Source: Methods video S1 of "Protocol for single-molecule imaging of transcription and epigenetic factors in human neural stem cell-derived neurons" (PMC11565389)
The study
The authors describe how to culture human neural stem cell-derived cortical neurons, introduce tagged nuclear proteins by electroporation, and film single molecules of them in living cells with a thin inclined light sheet (HILO) and an EMCCD camera.

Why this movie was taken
It is the worked example of imaging and spot analysis. The protein is the transcription factor CREB fused to HaloTag, expressed from a doxycycline-inducible plasmid and labelled with a fluorescent HaloTag ligand (TMR or a far-red dye; which one is not stated for this movie). Both panels show the same nucleus in greyscale. Left: the camera image. Right: the image in the spot-tracking software PTA, apparently after background subtraction, with cyan boxes marking spots the software detected. The protocol uses 0.1 s exposures for 2 min; the part shown here and its playback rate are not stated, and no clock is printed. No stimulus is mentioned. Scale bar 10 µm.

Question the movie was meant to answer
Where and for how long do labelled CREB spots appear in the nucleus, and how well do the software's boxes match the spots visible by eye?

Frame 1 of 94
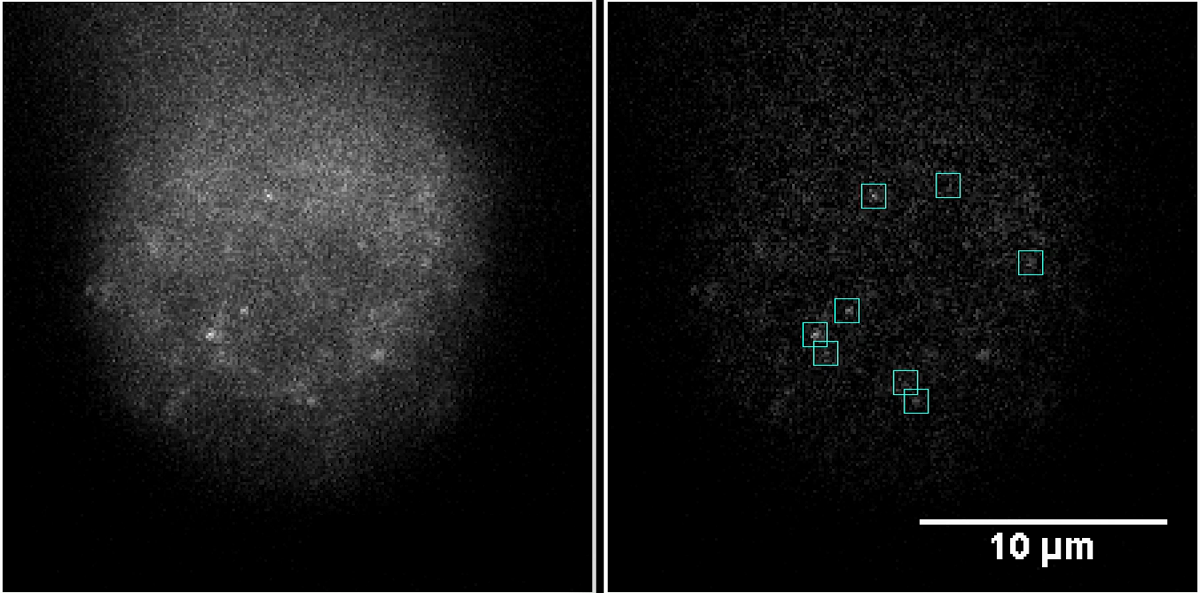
CREB is a transcription factor that binds DNA as a dimer through its bZIP domain, mainly at CRE sequences, and recruits coactivators such as CBP once phosphorylated at Ser133, which is how neurons couple activity to gene expression. Known from other single-molecule work, it spends most of its time diffusing and sampling chromatin, with only brief binding and a minority of stays lasting seconds. Here a human neuron carries CREB-HaloTag. If exposures are the protocol's 0.1 s, a freely diffusing molecule crosses micrometres and smears into haze, while one held on chromatin keeps its light in a diffraction-limited spot. Spot lifetime therefore reports residence, cut short by bleaching or leaving the light sheet.

At this moment most labelled CREB appears unresolved: a diffuse glow fills a nucleus roughly 16 µm across, probably mixing mobile and out-of-focus molecules. A few CREB molecules or small groups stand out as sharp points, the strongest in the lower left of the nucleus and another in its upper half, both boxed. Eight boxes are drawn, but several enclose signal barely above noise, whereas a broader spot at lower right is unboxed, perhaps out of focus or a cluster. One frame cannot show binding; persistence must.

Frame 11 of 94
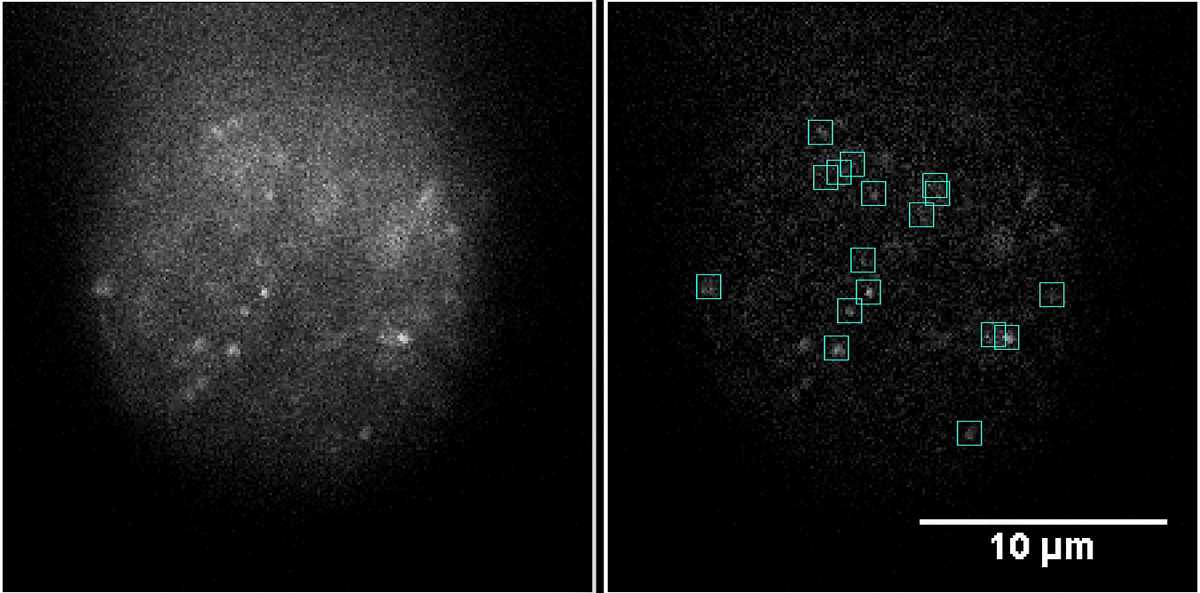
Some CREB molecules now look held on chromatin while others come and go, so the nucleus contains both longer and shorter stays. A dim CREB spot just left of the nuclear centre keeps its place from frame 1 to frame 11. A fainter one at the lower left holds from about frame 3, and one near the bottom edge recurs at one position from about frame 4. The upper spot also stays put, dimming around frame 8 until it loses its box though a faint signal remains, so the software probably splits one stay there. Dye fluctuation, slight defocus or rebinding at one site could explain the dip.

Other CREB spots turn over. The strongest one at the start is gone by frame 3; another near the right edge lasts from about frame 3 to 8, then fades; a bright one at lower right and one beside the central spot appear by frame 8 and remain. Arrivals probably reflect diffusing CREB being captured, but losses could be unbinding, bleaching or drift out of the sheet. Box counts roughly double, yet many boxes enclose near-noise signal, so this is not evidence of increased binding.

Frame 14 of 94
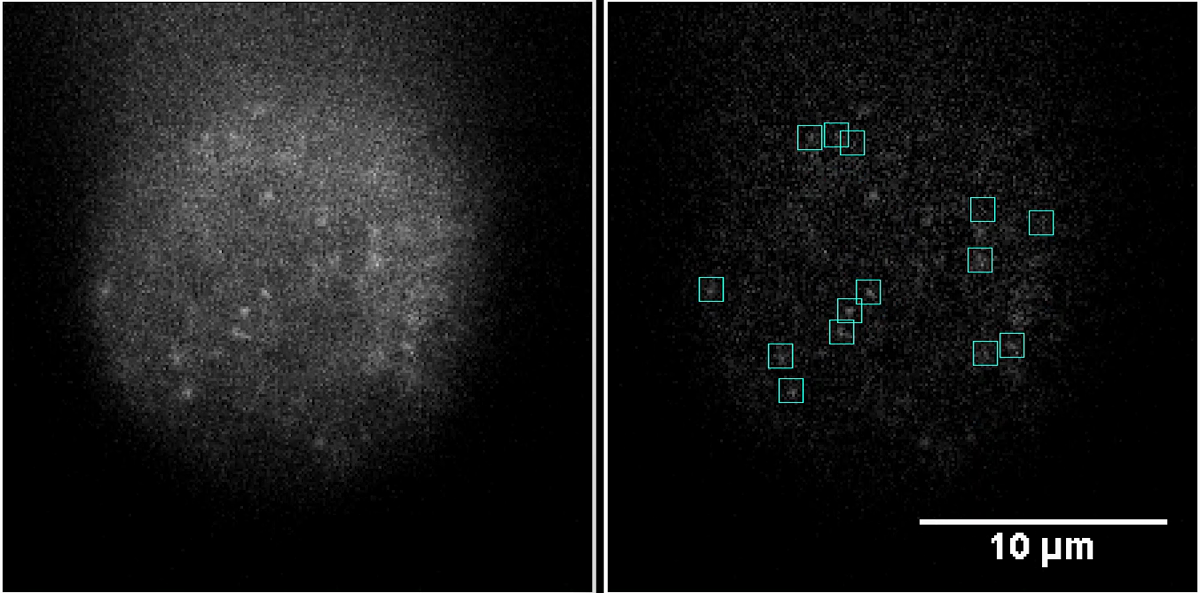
CREB stays on chromatin at some sites while neighbouring sites turn over. The dim spot left of the nuclear centre holds its place through all four frames, as does the upper spot, which loses its box at frame 14 while still visible. The spot beside the central one nearly vanishes at frame 13 and returns at the same position. Dye blinking is the simplest explanation, although rapid rebinding would look the same.

Just below this pair, a CREB spot shifts by about 0.6 µm while its neighbours stay put, so whole-nucleus drift cannot explain it. It may be a slowly moving molecule, or a loss followed by capture nearby. The bright lower-right spot dims sharply between frames 12 and 13, perhaps as one dye bleaches or one of several molecules leaves.

Detection remains imperfect: a broad spot in the right half goes unboxed at its brightest in frame 13, then is boxed when dimmer, so box lifetimes do not equal residence times.

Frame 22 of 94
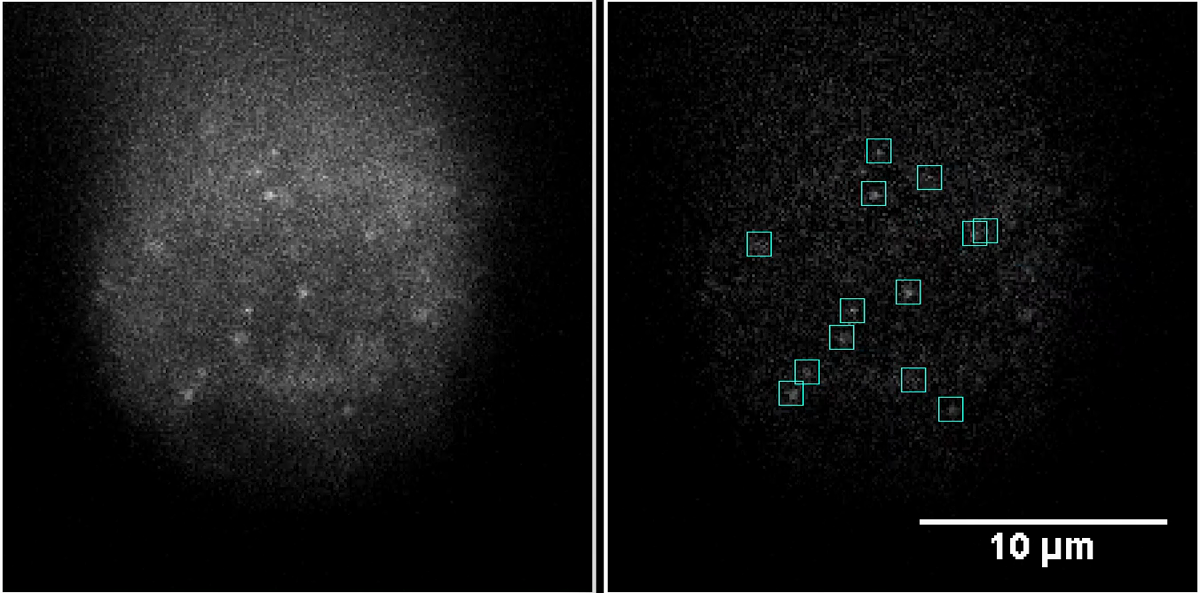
CREB keeps occupying a few chromatin sites while other spots turn over. The spot left of the nuclear centre stays within roughly 0.2 µm through frame 22. The upper spot also holds position, fading at frame 19 and becoming strongest at 21, so its intensity changes without evident relocation. Dye fluctuation, slight focus changes or molecules exchanging at one site could all do this.

The CREB spot just below the central one keeps wandering: it shifts about 0.6 µm between frames 17 and 18, then stays nearby and weakens. This favours a locally mobile molecule, perhaps on flexible chromatin, over a single loss and recapture, although neighbouring molecules could alternate. The companion that had blinked back is missing at frame 15, returns to its position at 16, and afterwards leaves only weak signal there at 19 to 21, so its stay ends by repeated flickering. A bright lower-right spot at 15 is absent by 17.

Boxes swing from 7 to 15 between frames 17 and 18, and the persistent lower-left spot goes unboxed at both, so detection, not binding, probably drives much of the swing.

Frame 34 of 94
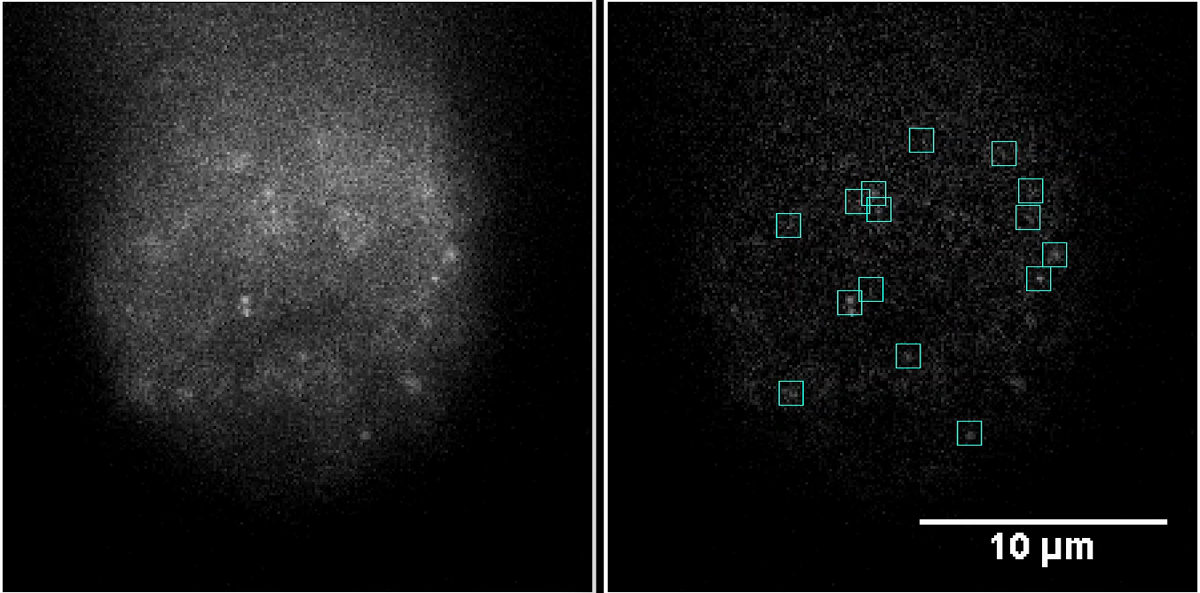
CREB holds three long-occupied chromatin sites while most other visits end within a few frames. The spot left of the nuclear centre, the upper spot and the fainter lower-left spot keep their positions throughout. The upper one brightens at frames 26 and 28, then dims by 30 without relocating; a second labelled molecule briefly sharing the site is possible, but so is dye fluctuation or a focus change.

From frame 33 the central site shows two points about 0.4 µm apart, the new one just above the old and clear by 34. Another CREB has probably settled nearby, since the original point keeps its place and brightness. Both fall in one box, so the box centre shifts although the original molecule hardly moves, an error that could mimic motion.

Shorter stays continue. The wandering spot is lost by frame 28, and a right-side spot, strong at 24 and 26, is faint by 28 and gone by 30. A bright CREB spot appears at frame 28 beside the persistent lower-left one and is gone by 30, while its neighbour remains, favouring a local event over defocus. A clear spot low in the nucleus at frame 30 goes unboxed.

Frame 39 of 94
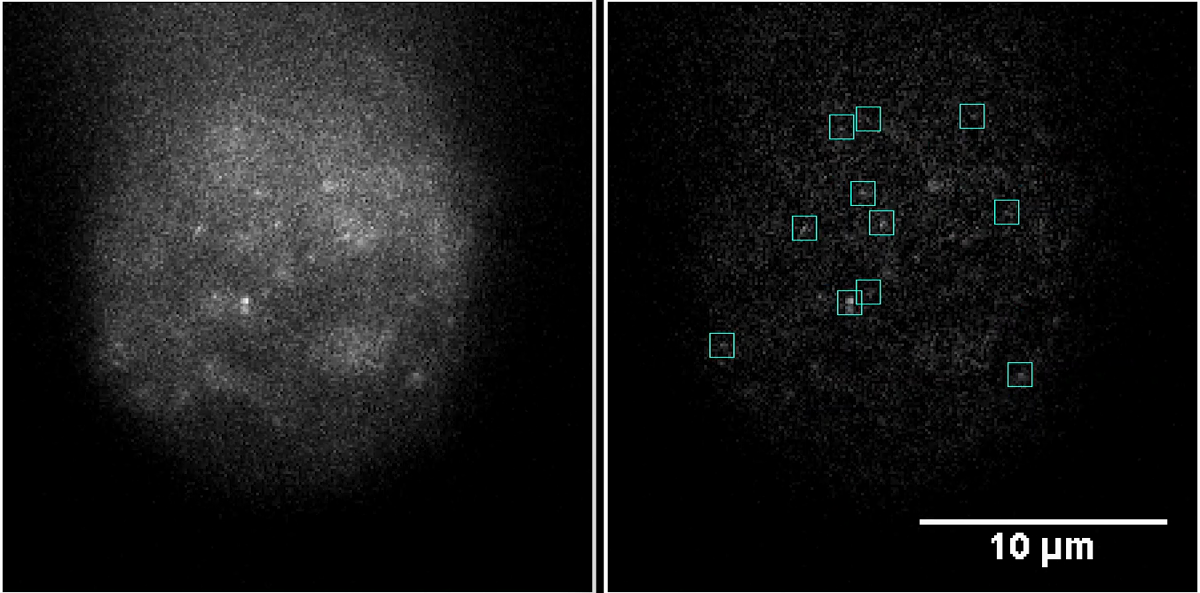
CREB keeps its original hold at the site left of the nuclear centre while a second, brighter molecule stays beside it. The lower point remains at the position and about the brightness it had before its companion came, and the upper one, about 0.4 µm away, is roughly twice as bright. Two labels on one CREB dimer would share a single point, so this is probably two neighbouring binding positions occupied together. The single box follows the brighter one, so its track would mix two stays.

The other long-occupied site empties: the upper spot is strong at frame 35 and shows no distinct signal from 36 to 39, although PTA still boxes the place at 38. A fainter CREB about 0.8 µm below it is still visible at 37 and 38, and the central pair stays bright, so general defocus is unlikely. Release, bleaching or a long dark state of the dye would fit.

Shorter visits continue. The bottom spot dims and loses its box after 35, a right-side spot lasts about two frames, and a bright CREB below the central site appears only at 38, probably a transient encounter. Distinct spots at upper left in 38 and upper right of centre in 39 go unboxed.

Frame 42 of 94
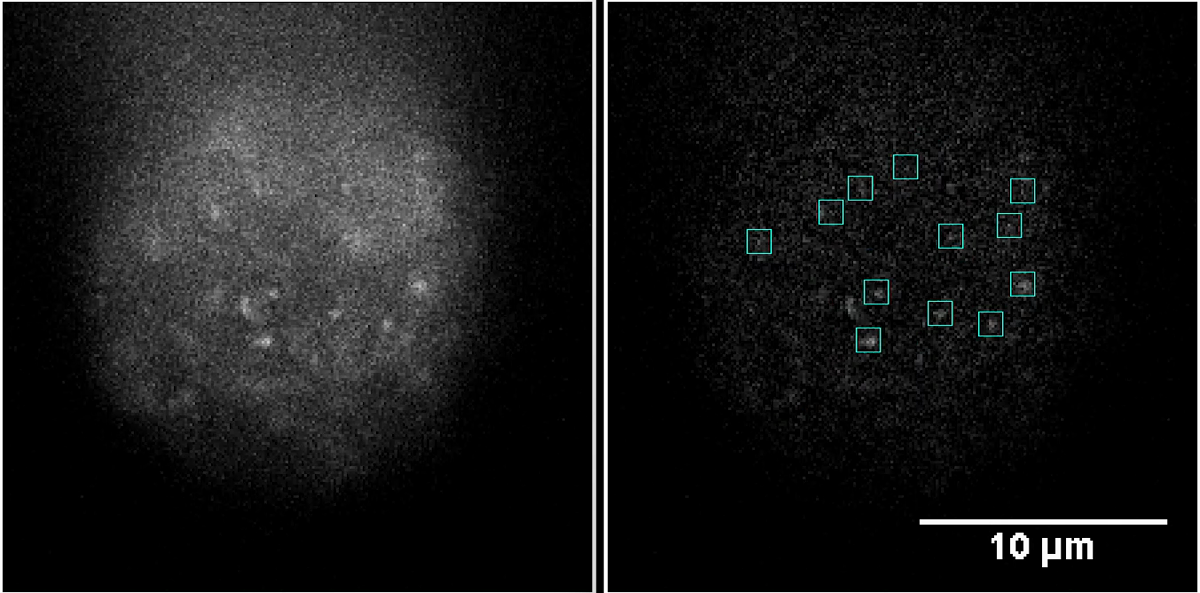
CREB's double occupancy left of the nuclear centre breaks up at the end of this interval. The upper, brighter molecule peaks at frame 40, when its light dominates one compact spot; both points stand out again at 41, and by 42 the upper one has fallen to about a third of its peak, leaving a dim, elongated smear. The lower point still gives its usual brightness at its usual place, so the change is mainly in the second molecule. That CREB may be leaving or moving during the exposure; dye fluctuation is possible. Nearby spots stay sharp, which argues against the whole nucleus leaving focus.

Other CREB molecules appear as this pair weakens. One just below is faint and unboxed at 41, then clear at 42, and a bright one near the right edge appears only at 42. Nothing shows these came from the fading molecule. A spot to the lower right of the site persists from 41 to 42, whereas one at upper left of it lasts a single frame. PTA drops the smear despite its visible signal, so the box's end does not establish dissociation.

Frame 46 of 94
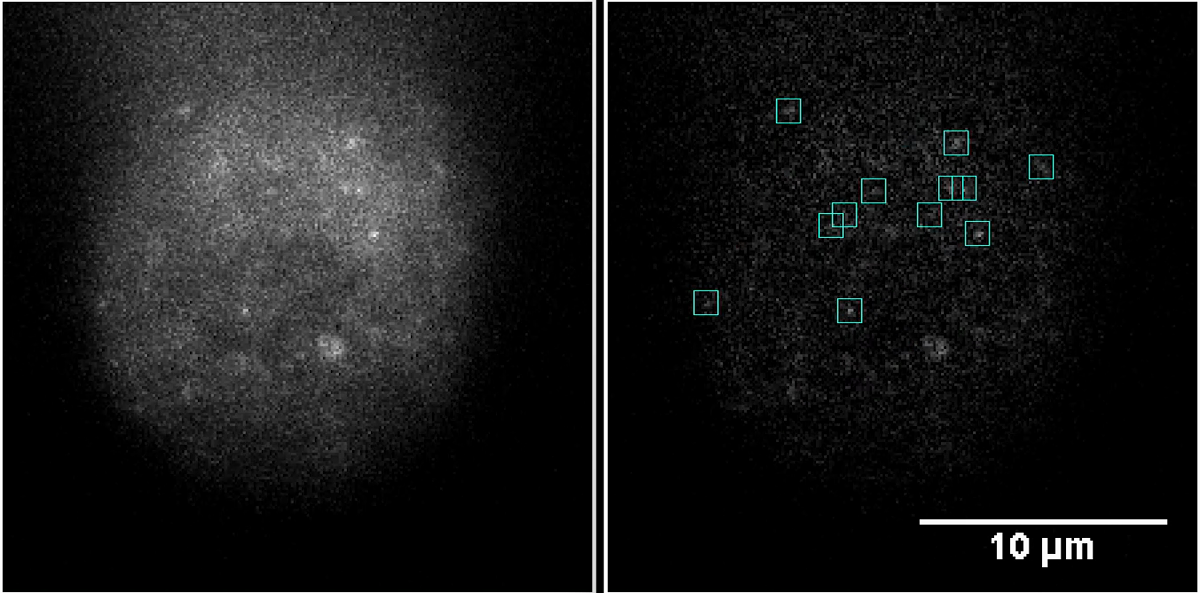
CREB's original molecule left of the nuclear centre outlasts its companion. At frame 43 a compact, bright spot sits within about 0.15 µm of the lower, older position with only weak light above it, and from 44 a single dim point remains at the place and brightness seen before the second molecule arrived. The simplest reading is one long stay beside a neighbour that came and went over about ten frames. The brightness at 43 could be a second CREB briefly sharing the spot or a dye fluctuation. At 45 another CREB appears about 1 µm above it and is gone by 46, probably a separate short visit.

Most neighbours leave quickly: the spot just below is gone by 43, the right-edge one by 44, and a bright one right of the central site at 44 by 45. The upper site stays without a distinct spot.

By 46 several sharp CREB spots occupy the upper right, where the glow had brightened at 45. Fresh captures or molecules entering focus would both fit. A broad, roughly 1 µm spot in the lower half goes unboxed, perhaps defocused CREB, several molecules together or motion during exposure, while near-noise spots are boxed.

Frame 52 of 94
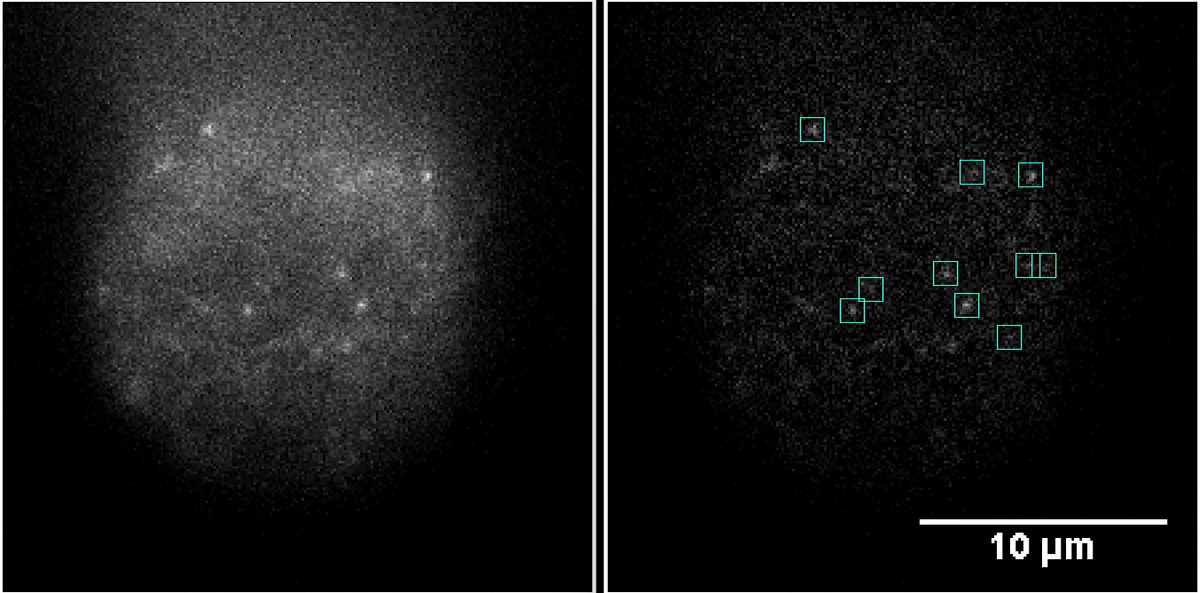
CREB's longest-held site, left of the nuclear centre, stays occupied without visible relocation from frame 46 to 52, varying in brightness as a single point. The other two long sites are quiet: the upper one shows no distinct spot throughout, and the lower-left one, clear through 46, leaves only weak, unboxed signal. Because the central spot stays sharp, these losses are probably local.

The upper-right spots seen at 46 show graded stays: the brightest holds position through 49 and is gone at 50, while the one above it fades by 48. The first lies within about 0.2 µm of the right-side spot of frames 20 to 28, so CREB may have been captured there again. A site between them is visible at 46 and 47, lost at 48, then returns at 49 and 50, so blinking or recapture at one place fits.

The broad patch in the lower half sharpens into a point at 47, with other brief points nearby, then stays as patchy, changing light. This favours several CREB molecules sharing a region, though focus may contribute.

Few sharp spots show at 48 to 50; a bright CREB then appears right of centre at 51 and remains at 52, probably a fresh capture. At 48, many boxes enclose noise.

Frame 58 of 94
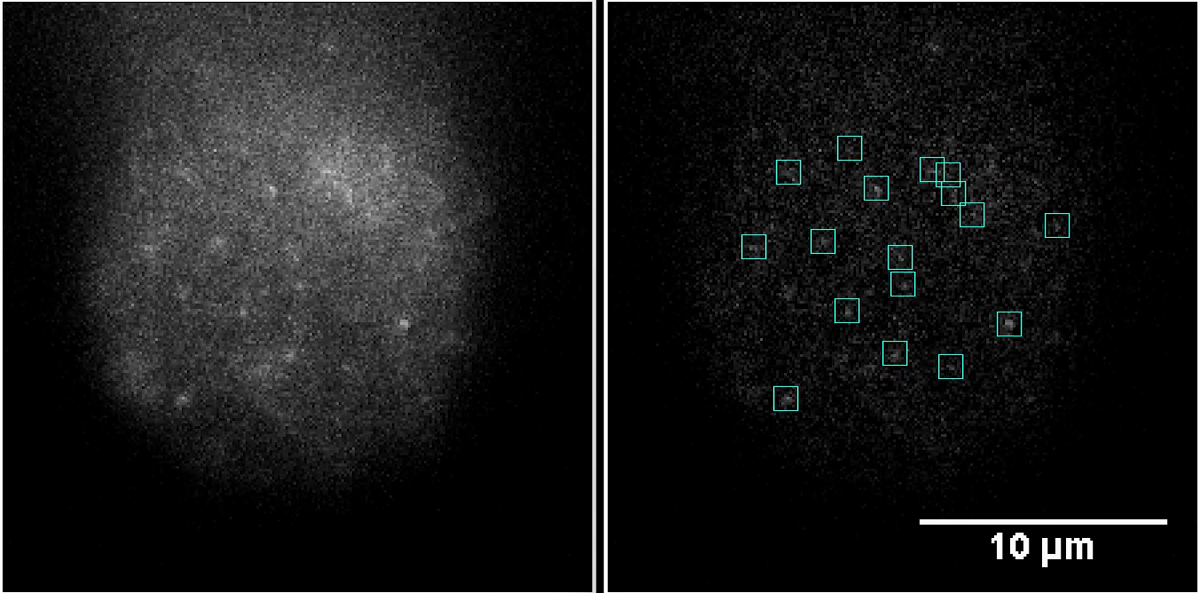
CREB reoccupies two long-used regions while its mobile pool shifts around them. The upper site, without a distinct spot since frame 36, shows CREB again from 56, about 0.15 µm from its earlier position, and holds it to 58; recapture at the same place or a dye leaving a dark state would fit. At the lower left, CREB appears at 54 and stays through 58, but about 0.3 µm from the position held up to 46, so this may be a neighbouring binding position. The site left of the nuclear centre keeps its place from 52 to 58. It loses its box at 57, where only a faint, broader signal remains, and is boxed again at 58, probably from brief motion, defocus or dye fluctuation.

Other visits are graded. The spot right of centre that arrived at 51 is gone at 53; one at upper right weakens over 53 to 55; a bright one near the central site lasts only frame 55; a right-edge spot, dim from 52, is bright at 56 and 57.

By 57 and 58 the upper-right glow brightens into a patch about 2–3 µm wide. PTA divides part of it into several boxes, but mobile or defocused CREB crowding the region could explain it without separate binding events.

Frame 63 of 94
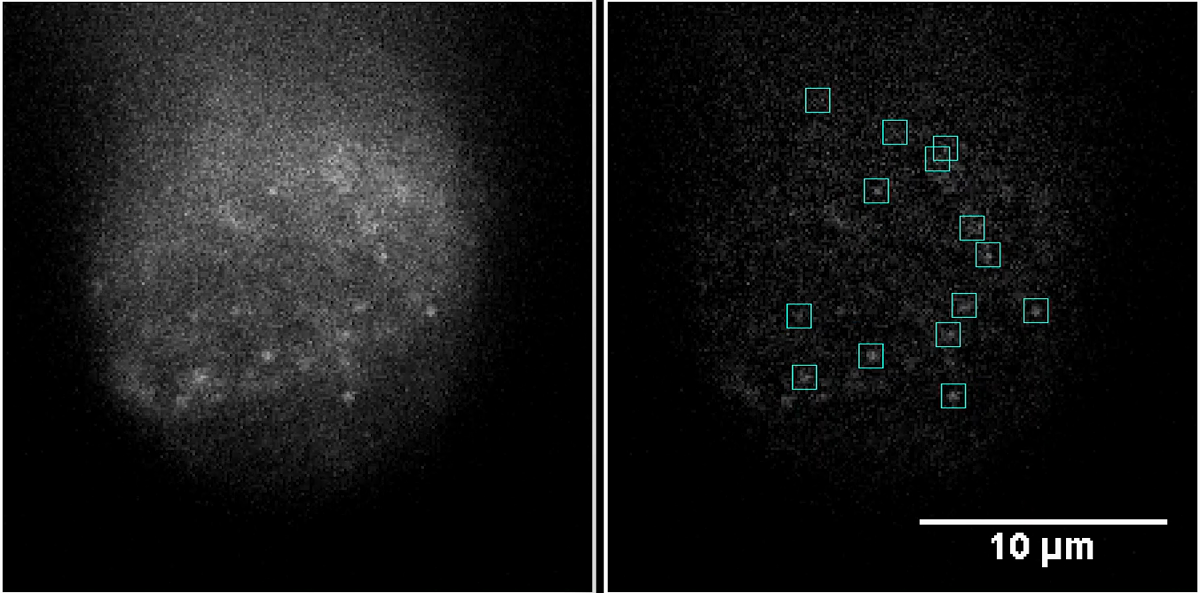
CREB stays captured at a few sites while the crowded upper-right pool disperses. The site left of the nuclear centre holds position through 62; at 63 the spot there is gone and only faint, unboxed signal appears about 0.4 µm to its left, a possible hop or a different molecule. The reoccupied upper site stays put through all six frames, even as a brighter CREB appears about 0.8 µm away at 60 and is gone at 61, so local visits need not disturb a bound neighbour. The lower-left spot loses its box at 60 and again at 63 but keeps its signal and place, although patchy light surrounds it by then.

The upper-right glow stays strong at 59, drops at 60 and returns as scattered patches, which favours mobile or defocused CREB over a stable bound cluster.

Near the bottom, a CREB spot clear from 60 creeps about 0.8 µm inward by 63 in small steps while the upper spot stays still. Whole-nucleus drift is therefore unlikely; it is probably bound to locally moving chromatin or sliding between nearby sites, though successive molecules could mimic this.

